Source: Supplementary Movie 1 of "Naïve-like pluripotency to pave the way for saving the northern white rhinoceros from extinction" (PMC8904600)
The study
The authors reprogram skin fibroblasts of a deceased female northern white rhinoceros into induced pluripotent stem cells (iPSCs), then test which cell types these can form and which state of pluripotency they can be kept in.

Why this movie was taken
It belongs to the tests of differentiation into the three germ layers, here mesoderm. iPSCs were grown on Geltrex to 90–100% confluence, then put through a cardiac protocol made for human cells: the GSK3 inhibitor CHIR99021 to activate WNT signalling, then two days later IWP2, in RPMI with CDM3 supplement. The movie is a single greyscale view of the culture, apparently transmitted light with no fluorescent marker; faint screen-like patterning suggests it may have been filmed off a monitor. The exact line, day of culture, frame interval and scale are not given, and no clock or scale bar is visible. About half of the frames are duplicates.

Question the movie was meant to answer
After this protocol, do the cells show any activity expected of heart muscle cells, and if so, where in the field and in what pattern over time?

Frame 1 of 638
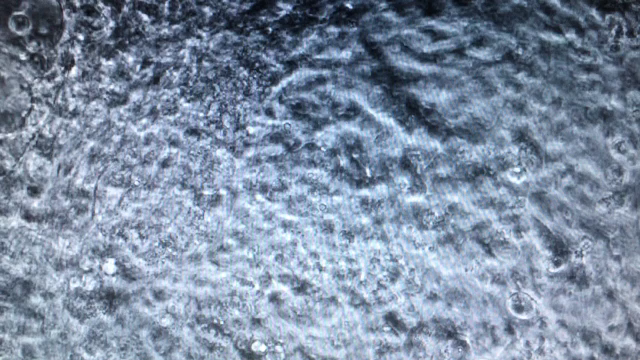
The culture is a crowded, multilayered sheet descended from northern white rhinoceros iPSCs that were pushed toward heart muscle. In human cells, CHIR99021 blocks GSK3, so β-catenin builds up and drives the cells into mesoderm. IWP2 then stops Wnt secretion, and this lets cardiac progenitors form. Cardiomyocytes that mature from them fire spontaneous action potentials; calcium enters, triggers more release from the sarcoplasmic reticulum, and sarcomeres shorten. Gap junctions pass the depolarization between neighbours, so a patch contracts as one and tugs on the passive cells around it. The movie asks whether rhinoceros cells follow the same route, with rhythmic shortening as the readout.

At this moment the cells have grown well past a flat monolayer: almost no bare substrate remains, and individual borders are hard to resolve. The tissue is uneven, with granular, tightly packed cells in one region grading into thick, curved ridges and furrows in the close-up, where the sheet has probably piled up or been drawn together. Scattered round, refractile bodies are probably loose or dying cells, common after this treatment. With no marker, cardiac identity cannot be read from shape, and one still cannot show contraction; the ridges could equally be non-muscle mesoderm or stroma.

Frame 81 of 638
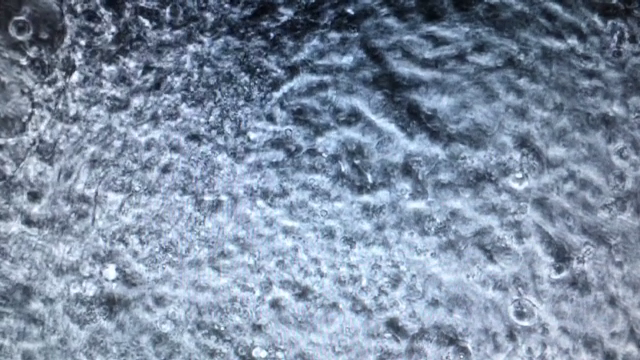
A patch of this tissue appears to have contracted, the first behaviour here that fits working heart muscle. The sheet stays nearly still until about frame 65, then changes abruptly: the granular cells on one flank are drawn toward the ridges, the curved ridge steepens, and the furrow beside it darkens and deepens. Cells on the far side move much less, so the tissue is deforming unevenly; a shift of the whole view would carry everything equally, as the slight drift does. The pull peaks within about four frames, and by this frame the granular cells, ridge and furrow have returned to the spacing they had before it.

Such quick, reversible shortening suggests coupled cardiomyocytes firing together, with calcium activating their sarcomeres and then being pumped away as they relax; elastic neighbours would help restore the sheet. Crawling or wound-like contraction would not usually reverse so soon. One pull cannot establish a rhythm, or exclude another contractile cell type such as smooth muscle.

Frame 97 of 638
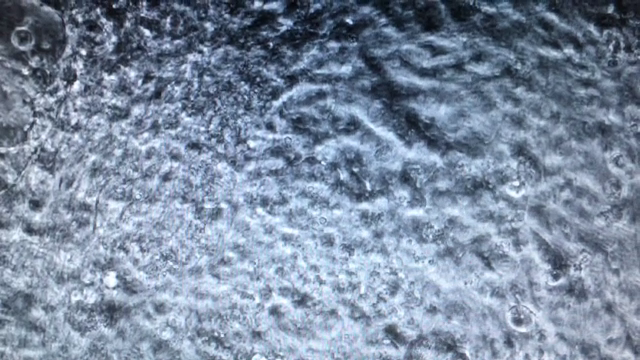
The tissue appears to rest between contractions. The granular cells, the curved ridge and the furrow keep almost the same spacing and shape throughout, and no new pull develops. Distant cells and loose round bodies shift in nearly the same direction and by similar amounts as the ridge, so this slow displacement is drift of the view rather than shortening.

If the earlier pull came from cardiomyocytes, this quiet would fit diastole: calcium has been returned to the sarcoplasmic reticulum or pushed out of the cells, the sarcomeres are relaxed, and the membranes are probably drifting back toward threshold for the next action potential. None of that is visible here.

The ridge and furrow do not relax any further, as expected if the recoil was already complete and this is the tissue's resting form. Whether this pause belongs to a regular beat depends on another contraction arising in the same patch.

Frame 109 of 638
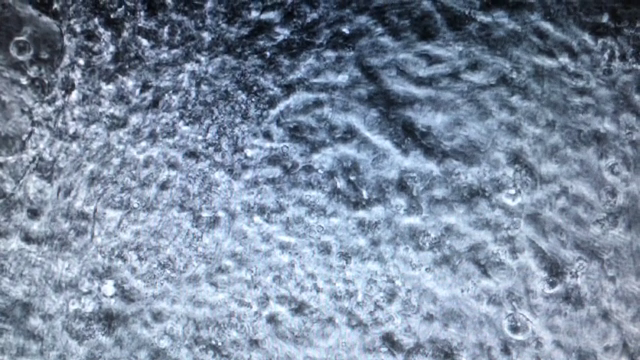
The tissue remains at rest, with no second contraction in the patch that pulled earlier. The granular cells, curved ridge and furrow keep almost the same spacing and shape. They shift together with the loose round bodies and distant cells, so the movement is again drift of the view rather than shortening.

If cardiomyocytes made the earlier pull, they are still in diastole: cytosolic calcium is probably low, the sarcomeres are relaxed, and any pacemaker-like cells are still depolarizing toward threshold. Immature human iPSC-derived cardiomyocytes can fire spontaneously this way, but a pause between beats looks the same as a patch that has stopped. The continued quiet does show that the pull was a discrete event rather than a steady gathering of the sheet, and the ridge's stable shape supports reading it as the resting form. Only a repeat in the same place would show rhythm.

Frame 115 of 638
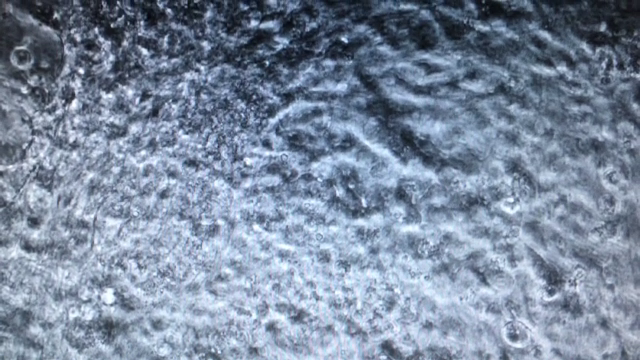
The tissue is still at rest, and no second contraction begins. The ridge, the furrow and the granular cells on its flank keep their shape and spacing. They move by about the same distance and in the same direction as the loose round bodies at the far edges of the culture, so this is drift of the view; a pull would shift the flank relative to those bodies.

If the earlier pull came from cardiomyocytes, their sarcomeres probably remain relaxed, with no action potential yet strong or widespread enough to shorten the patch. Weak twitches by a few cells could be absorbed by the thick, elastic sheet and go unseen. The unchanged ridge also gives no sign of slow, sustained tightening. The quiet lengthens the minimum gap between contractions, but cannot yet separate slow beating from an isolated event.

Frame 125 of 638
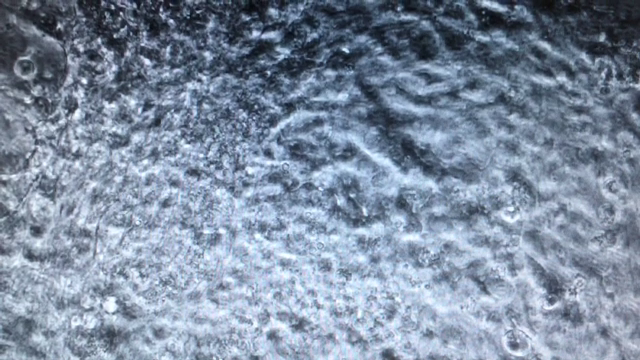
The tissue stays at rest, and no second contraction begins. The ridge, the furrow beside it and the granular cells on its flank keep their shape and spacing. They shift together with loose round bodies on both sides of the culture, so this is drift of the view; a contraction would draw the flank toward the ridge and deepen the furrow.

If cardiomyocytes made the earlier pull, their sarcomeres are probably still relaxed and any pacemaker-like cells remain below threshold. Long pauses are plausible: human iPSC-derived cardiomyocytes often beat slowly or irregularly while immature, and passive cells coupled to a small muscle patch can draw off depolarizing current and delay firing. Neither membrane voltage nor coupling can be seen here. Without a second pull, rhythm remains unproven.

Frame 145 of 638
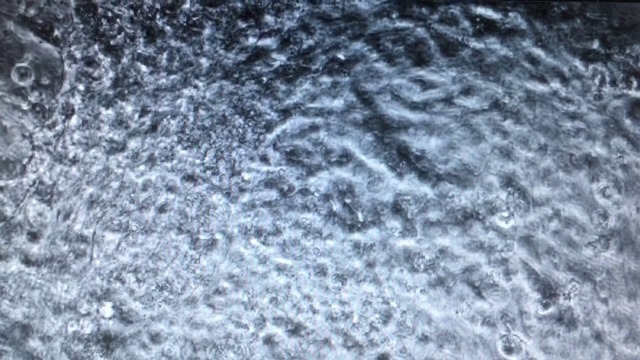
The tissue still has not contracted a second time. The ridge, furrow and flanking granular cells keep nearly the same spacing, and their displacement follows that of loose bodies on either side of the culture, so it fits camera movement rather than local shortening. The ridge's lower end looks slightly crisper in the latest view, but without the flank being drawn in, that could be focus and does not show a beat starting.

Earlier I called such pauses long, but that was premature because the frame interval is unknown. If this was filmed in real time at an ordinary video rate, the quiet since the pull would be only a couple of seconds, an unremarkable diastole for slowly beating human iPSC-derived cardiomyocytes. Calcium clearance itself usually takes less than that, so the wait would then probably reflect slow pacemaker depolarization. Rhythm remains untested.

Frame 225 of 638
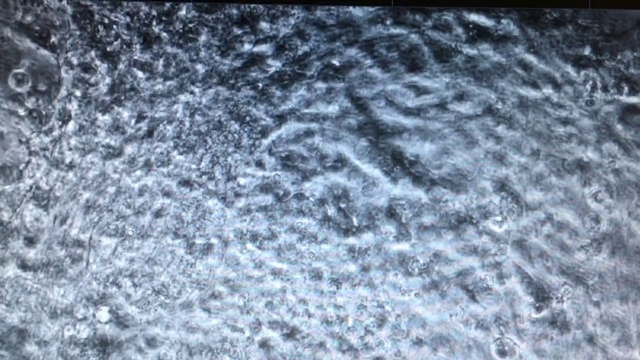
The same patch contracts a second time early in this stretch, then rests. Around frame 163 the granular cells and the edge of the clear gap jump toward the ridge and blur with their own speed, while the furrow shifts the opposite way. The loose body inside the gap stays almost in place, so the camera has not simply moved. The pull peaks within about four frames, and nearly all of it has sprung back after about twelve. Across the granular cells the tissue shortens by between 4 and 5%, about as much as in the first pull.

A repeat in the same place, with the same size and speed, fits coupled cardiomyocytes firing an action potential together and filling their calcium stores to a similar level each time, although neither can be seen. It also weakens the idea of an isolated event. The two pulls begin about 96 frames apart, near three seconds at an ordinary video rate. Single human iPSC-derived cardiomyocytes filmed in other work beat about 12 to 66 times a minute [PMC3984432], so this would be slow but not unusual. One interval does not yet make a rhythm.

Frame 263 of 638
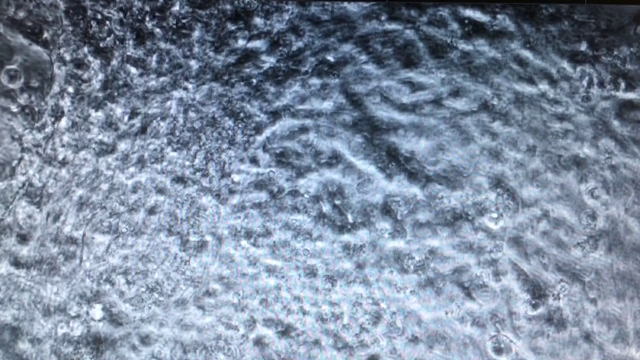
The tissue stays quiet, with no further contraction. The granular flank, the ridge and the furrow keep their spacing, and they shift together with the loose bodies at the far left of the culture. Cells toward the right move slightly less, but nothing draws in toward the ridge and springs back, so a small change in camera angle explains this better than a local pull.

If these are cardiomyocytes, they are in diastole and any pacemaker-like cells are probably depolarizing slowly toward threshold. About 100 frames have passed since the second pull began, slightly more than separated the first two, so a regular pacemaker of that period would fire about now. The patch also keeps its resting shape, with no sign of lasting contracture. The case for cardiac muscle rests on two brief, matching, reversible pulls, still too few to show a rhythm.

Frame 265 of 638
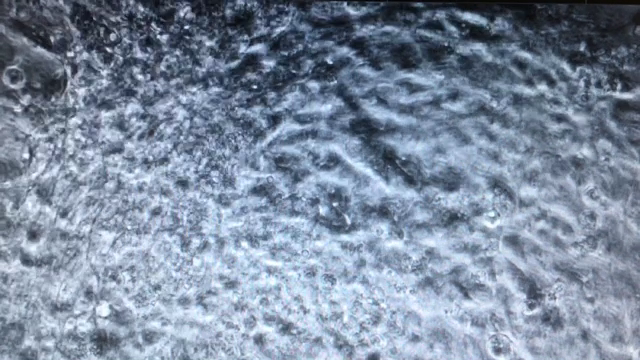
The same patch now contracts a third time. The granular cells on the ridge's flank are pulled abruptly toward it, and the edge of the clear gap beyond them goes with them. The loose round body inside that gap and those on the opposite side of the culture hardly move, so this is not the drift seen earlier. The cells at the gap's edge travel farthest and those nearer the ridge progressively less, so the granular sheet itself is shortening. The main muscle may therefore lie there, with the ridge partly passive.

Such a sudden, collective onset fits one action potential spreading through coupled cardiomyocytes, with calcium triggering their sarcomeres almost together, although neither is visible here. This pull follows the second by about 102 frames, close to the 96 that separated the first two. That begins to look like a slow, fairly steady pacemaker, although two intervals are few. Relaxation of this beat has not yet been seen.

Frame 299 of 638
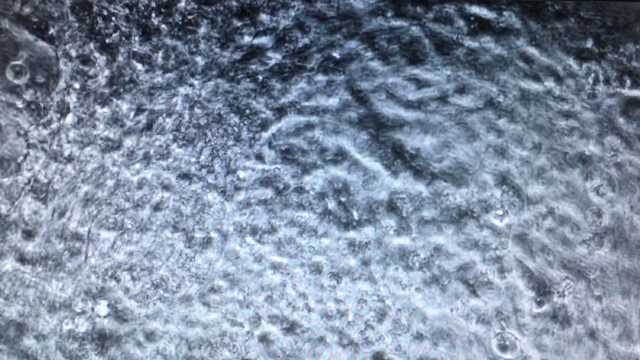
The contracted patch relaxes, completing its third beat. The shortening is still held briefly, then releases within a few frames: the granular cells at the edge of the clear gap slide back away from the ridge, while the loose body inside the gap shifts slightly the other way. The furrow moves away from the granular flank, and the tissue beyond it, with the loose bodies lying on it, goes along. Both sides therefore seem to have been drawn toward a zone between them. The patch then stays quiet.

This pull, hold and fast release fits cardiomyocytes ending one action potential together. Their calcium would be returned to stores by SERCA or exported by the sodium-calcium exchanger, freeing sarcomeres to lengthen while stretched neighbours recoil. At an ordinary video rate, the shortening would last a few tenths of a second, plausible for human iPSC-derived cardiomyocytes and faster than typical smooth-muscle contraction. The actual frame rate is unknown, and two similar intervals only hint at a rhythm.

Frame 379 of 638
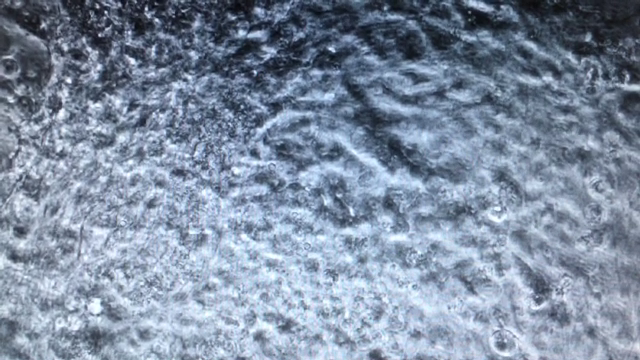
The patch contracts a fourth time, beginning around frame 343, and is back at rest well before this frame. The granular cells and the edge of the clear gap jump toward the ridge and smear, the furrow shifts toward them, and the loose body inside the gap moves only slightly. The shortening across the granular cells again reaches about 4.5% and is almost entirely released within about twelve frames. Outside this beat, displacement varies smoothly across the culture, which fits a tilting or approaching camera.

If these are cardiomyocytes, the constant size and quick, complete release suggest that each beat is a full response of the same coupled cells, with calcium cleared effectively in between and no lingering contracture. The pull came about 78 frames after the third, sooner than the earlier intervals of 96 and 102. At an ordinary video rate all three lie near three seconds. Pacemaking therefore looks slow and moderately variable, as can happen in young human iPSC-derived cardiomyocytes.

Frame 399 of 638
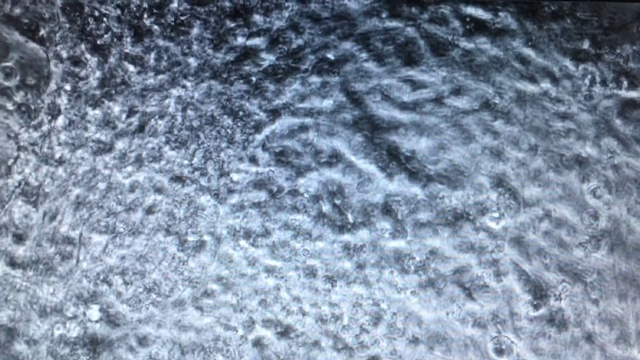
The tissue remains at rest, with no new contraction. The granular cells keep their spacing to the ridge and to the gap's edge, and the furrow beside the ridge neither deepens nor shifts on its own. Ridge, furrow and loose bodies at both ends of the culture all move the same way by similar amounts, so this is camera drift; a beat would pull the gap's edge toward the ridge while the loose body inside the gap stayed behind.

If these are cardiomyocytes, they are still in diastole, with sarcomeres probably relaxed and membrane voltage below threshold. The silence also argues against early extra beats, such as those triggered by spontaneous calcium release soon after a contraction, at least any strong enough to move the sheet. About 56 frames have passed since the fourth pull began. If the pacemaker keeps to the range of the earlier intervals, the next pull should come roughly 20 to 45 frames from now.

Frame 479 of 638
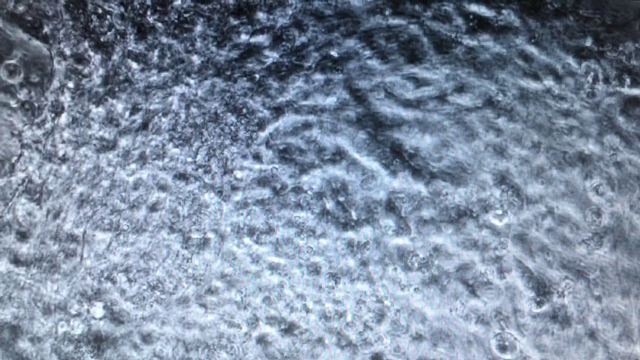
The patch stays at rest, although the time when the earlier intervals would have brought the next beat has passed. The granular cells at the gap's edge keep their spacing from both the ridge and the loose body inside the gap, and the furrow holds its shape. All of them shift slightly with loose bodies across the culture, which is camera drift. The granular cells show no shortening even a tenth the size of the earlier beats, so a weak or partial twitch of the patch is unlikely to have been overlooked.

If these are cardiomyocytes, about 136 frames have gone by since the fourth pull began, against 78 to 102 between the earlier ones. Firing is therefore not strictly regular. The pacemaker cells may have slowed, or an impulse may have arisen without spreading into the muscle; motion cannot tell these apart. Cooling or changing pH outside the incubator could also lengthen the pause. The tissue's unchanged resting form shows that it has not drifted into sustained contraction.

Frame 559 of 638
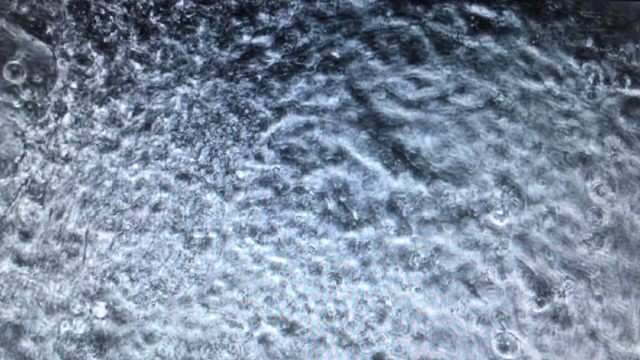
The patch beats a fifth time early in this stretch, around frame 493, then rests. The ridge and furrow shift toward the granular flank while those granular cells are pulled the opposite way and smear with their speed; the loose body inside the gap barely moves, so camera drift does not explain it. The tissue is back in its resting arrangement about fourteen frames after onset. The ridge side being drawn in supports the idea that the main shortening zone lies among the granular cells, pulling on both sides.

Five brief, reversible pulls in one place make coupled cardiomyocytes a stronger reading, probably triggered each time by an action potential and calcium release. This beat came about 150 frames after the fourth, nearly twice the preceding interval of 78, yet its size is unchanged. A pacemaker that kept time while one impulse failed to excite the patch would give such a gap, but so would a true pause; neither can be seen. At an ordinary video rate the gap would be about five seconds. Contraction alone still does not prove cardiac identity.

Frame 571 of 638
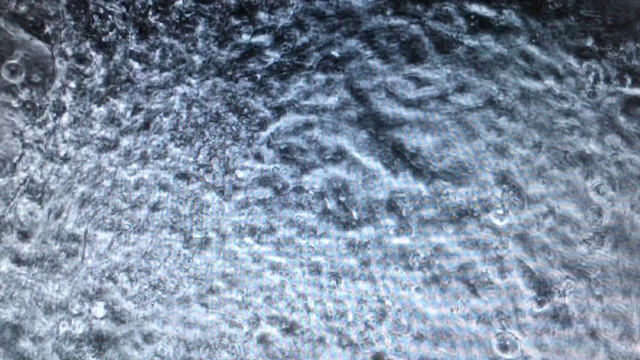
The patch stays at rest after its fifth beat, with no new contraction. The ridge, the furrow and the granular cells keep their shape and spacing. The loose body inside the gap shifts very slightly together with the gap's edge, so this is drift of the view and not shortening.

If these are cardiomyocytes, they are still in diastole, with sarcomeres probably relaxed. The tissue also shows no extra twitch following the fifth beat, as was the case after the earlier ones. That gives no sign of early after-contractions, though weak ones could be absorbed by the thick sheet.

About 78 frames have passed since the fifth pull began, equal to the shortest interval so far. If the long gap before that pull was one skipped beat, the next should come almost at once; if the pacemaker has slowed for good, the quiet should continue.

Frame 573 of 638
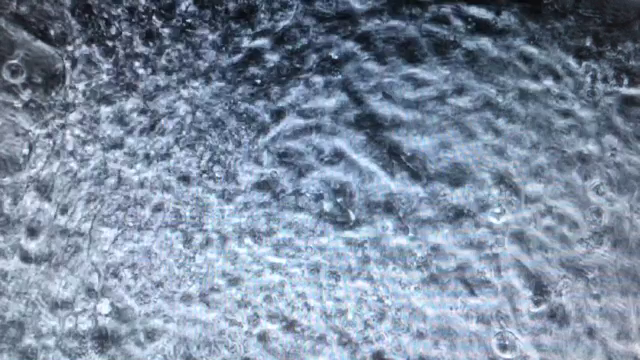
The patch contracts for a sixth time. Within a frame or two, the edge of the clear gap and the granular cells beside it jump toward the ridge, while the furrow and ridge shift the opposite way. The loose body inside the gap and those at the far corner barely move. The two sides therefore converge on a zone among the granular cells, the clearest support yet for placing the main muscle there. Such synchronous onset fits one action potential spreading through gap-junction-coupled cardiomyocytes, with calcium engaging sarcomeres together, though neither is visible. Relaxation has not yet been seen.

This pull follows the fifth by about 80 frames, close to the 78 between the third and fourth, so the long gap in between was not the start of a lasting slowdown. The intervals so far are about 96, 102, 78, 150 and 80 frames. The 150-frame gap is nearly two of the short intervals, which favours one skipped beat, but a variable pacemaker remains possible.

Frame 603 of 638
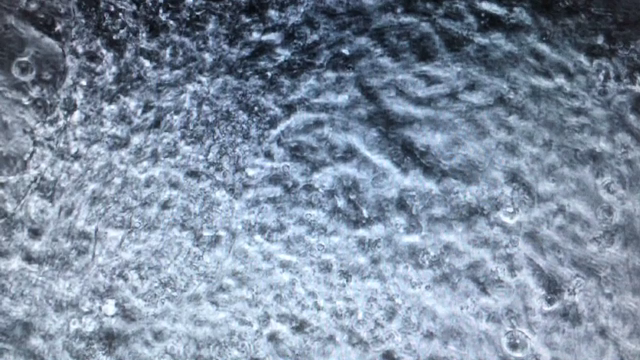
The patch relaxes, completing another beat. The granular cells are still smeared shortly after the pull, probably because they are already sliding back. The gap's edge then moves away from the ridge relative to the loose body inside the gap, while the ridge and furrow shift the other way and the lower furrow opens out. Most of this recoil is over 10 to 12 frames after onset; from there, patch and distant loose bodies move together, which is camera drift.

Both sides spreading from the zone they converged on supports active shortening among the granular cells, with the stretched surroundings helping restore length. If these are cardiomyocytes, their calcium is probably falling as SERCA and sodium-calcium exchange remove it, releasing the sarcomeres. At an ordinary video rate, the cycle of pull and release takes about 0.4 seconds. Single human iPSC-derived cardiomyocytes filmed in other work took about 0.4 to 1 second [PMC3984432], so this would be at the brief end. The beat matches the earlier ones in size and duration and so favours one recurring, coupled twitch, even though the pauses between beats vary.

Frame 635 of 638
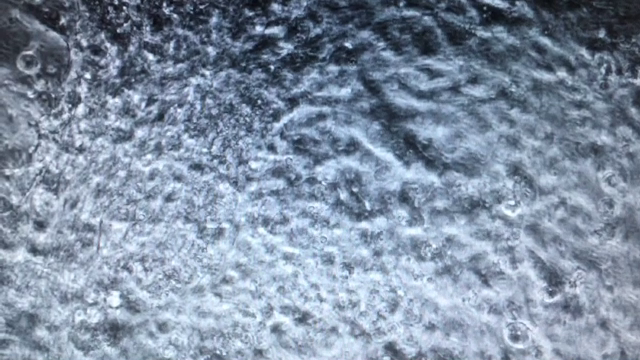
The patch rests through the last stretch, with no further contraction. The granular cells keep their spacing to the ridge and to the loose body inside the gap, and the furrow holds its shape. Loose bodies at opposite ends of the culture shift much as the tissue does, so this is camera drift. If these are cardiomyocytes, they are back in diastole, with low calcium and relaxed sarcomeres. The patch has settled into nearly the same form after each pull, so the beats leave no visible contracture.

The movie therefore shows six brief, reversible contractions of nearly equal size in one region, probably centred among the granular cells, while the sheet beyond the ridge is mostly carried along. Synchronous onset and quick release favour electrically coupled cardiomyocytes, as expected if the Wnt on-then-off protocol works in rhinoceros cells. The beating is recurrent but uneven, with one gap nearly twice as long as the intervals on either side. Sarcomere proteins such as cardiac troponin T, or calcium or voltage recordings, would be needed to confirm cardiac identity.

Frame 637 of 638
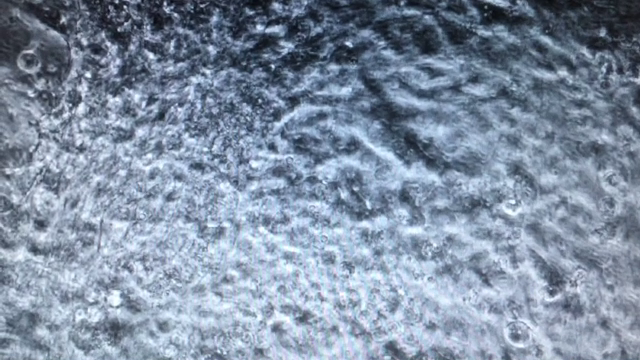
The patch ends the recording at rest. The ridge, the furrow and the granular cells keep their shape and spacing, and the gap's edge stays level with the loose body inside the gap. The only displacement is a tiny shift shared with loose bodies elsewhere, which is drift of the view rather than shortening. If these are cardiomyocytes, they are still in diastole, with their sarcomeres probably relaxed.

This last silence says little about rhythm. It began only about 64 frames after the onset of the latest pull, less than even the shortest interval of 78, so both steady and irregular firing would predict quiet here. The stronger evidence remains the six brief pulls in the same granular zone, each released without lasting deformation. That supports working, coupled muscle, probably cardiac.

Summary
Northern white rhinoceros iPSC derivatives form a thick, crowded sheet in which one granular region beside a ridge shortens and relaxes six times. The likely mechanism, known from human iPSC-derived cardiomyocytes, is spontaneous depolarization spreading through gap junctions. Calcium then activates sarcomeres, and its removal lets stretched neighbours pull the tissue back.

The pulls begin near frames 67, 163, 265, 343, 493 and 573. Each reaches its peak within about 4 to 6 frames and is nearly all released within 10 to 14. Across the granular cells the tissue shortens by 4.4 to 4.8% every time, so the beats are almost identical in size. The edge of the clear gap and the furrow move toward each other, then apart, while the loose body inside the gap barely moves. Between beats the tissue is quiet apart from camera drift and shows no visible contracture.

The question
Yes for activity, not for identity. The cells do show activity expected of heart muscle: brief, collective, reversible contractions recur in one region, centred in the granular cells between the clear gap and the ridge.

The pattern over time is recurrent but uneven. The intervals are about 96, 102, 78, 150 and 80 frames, with no weaker beat detected inside the long one. If the file plays at 30 frames per second, that is 2.6 to 5 seconds, or 12 to 23 beats per minute. Human iPSC-derived cardiomyocytes in other work beat about 12 to 66 times per minute as single cells [PMC3984432], and averaged about 9 per minute at day 20 and 22 at day 40 in another study [PMC6831300]. The true frame rate is unknown. Motion alone does not prove cardiac identity, and without an untreated control it cannot be credited to the protocol.

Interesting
The gap's edge and the furrow converge on granular cells, so the obvious ridge may be largely passive, perhaps stromal tissue or folded sheet. Shortening is 4 to 5% across the granular cells, about 3% from there to the ridge, and about 1% or less beyond it. I am fairly confident that the main shortening lies on the granular side, less so about what the ridge is. Troponin T and vimentin staining of the same field would test it.

The fifth pull followed the fourth after 150 frames, nearly twice the intervals of 78 and 80 on either side. One possibility is a pacemaker whose impulse once failed to excite the muscle; another is simply variable pacemaking, which the earlier intervals of 96 and 102 suggest. Confidence is low with five intervals. Longer recordings at 37 °C with calcium or voltage dye would separate these.

Shortening covers a broad area, including tissue beside the granular cells on the ridge's near side, but falls off sharply past the ridge, where the sheet is mostly carried along. Muscle may have formed only on one side, or excitation may stop at a poorly coupled border. Confidence is low, since weak contraction there could be hidden by the pull. Calcium imaging with local pacing, plus connexin 43 and troponin T staining across the ridge, would help.

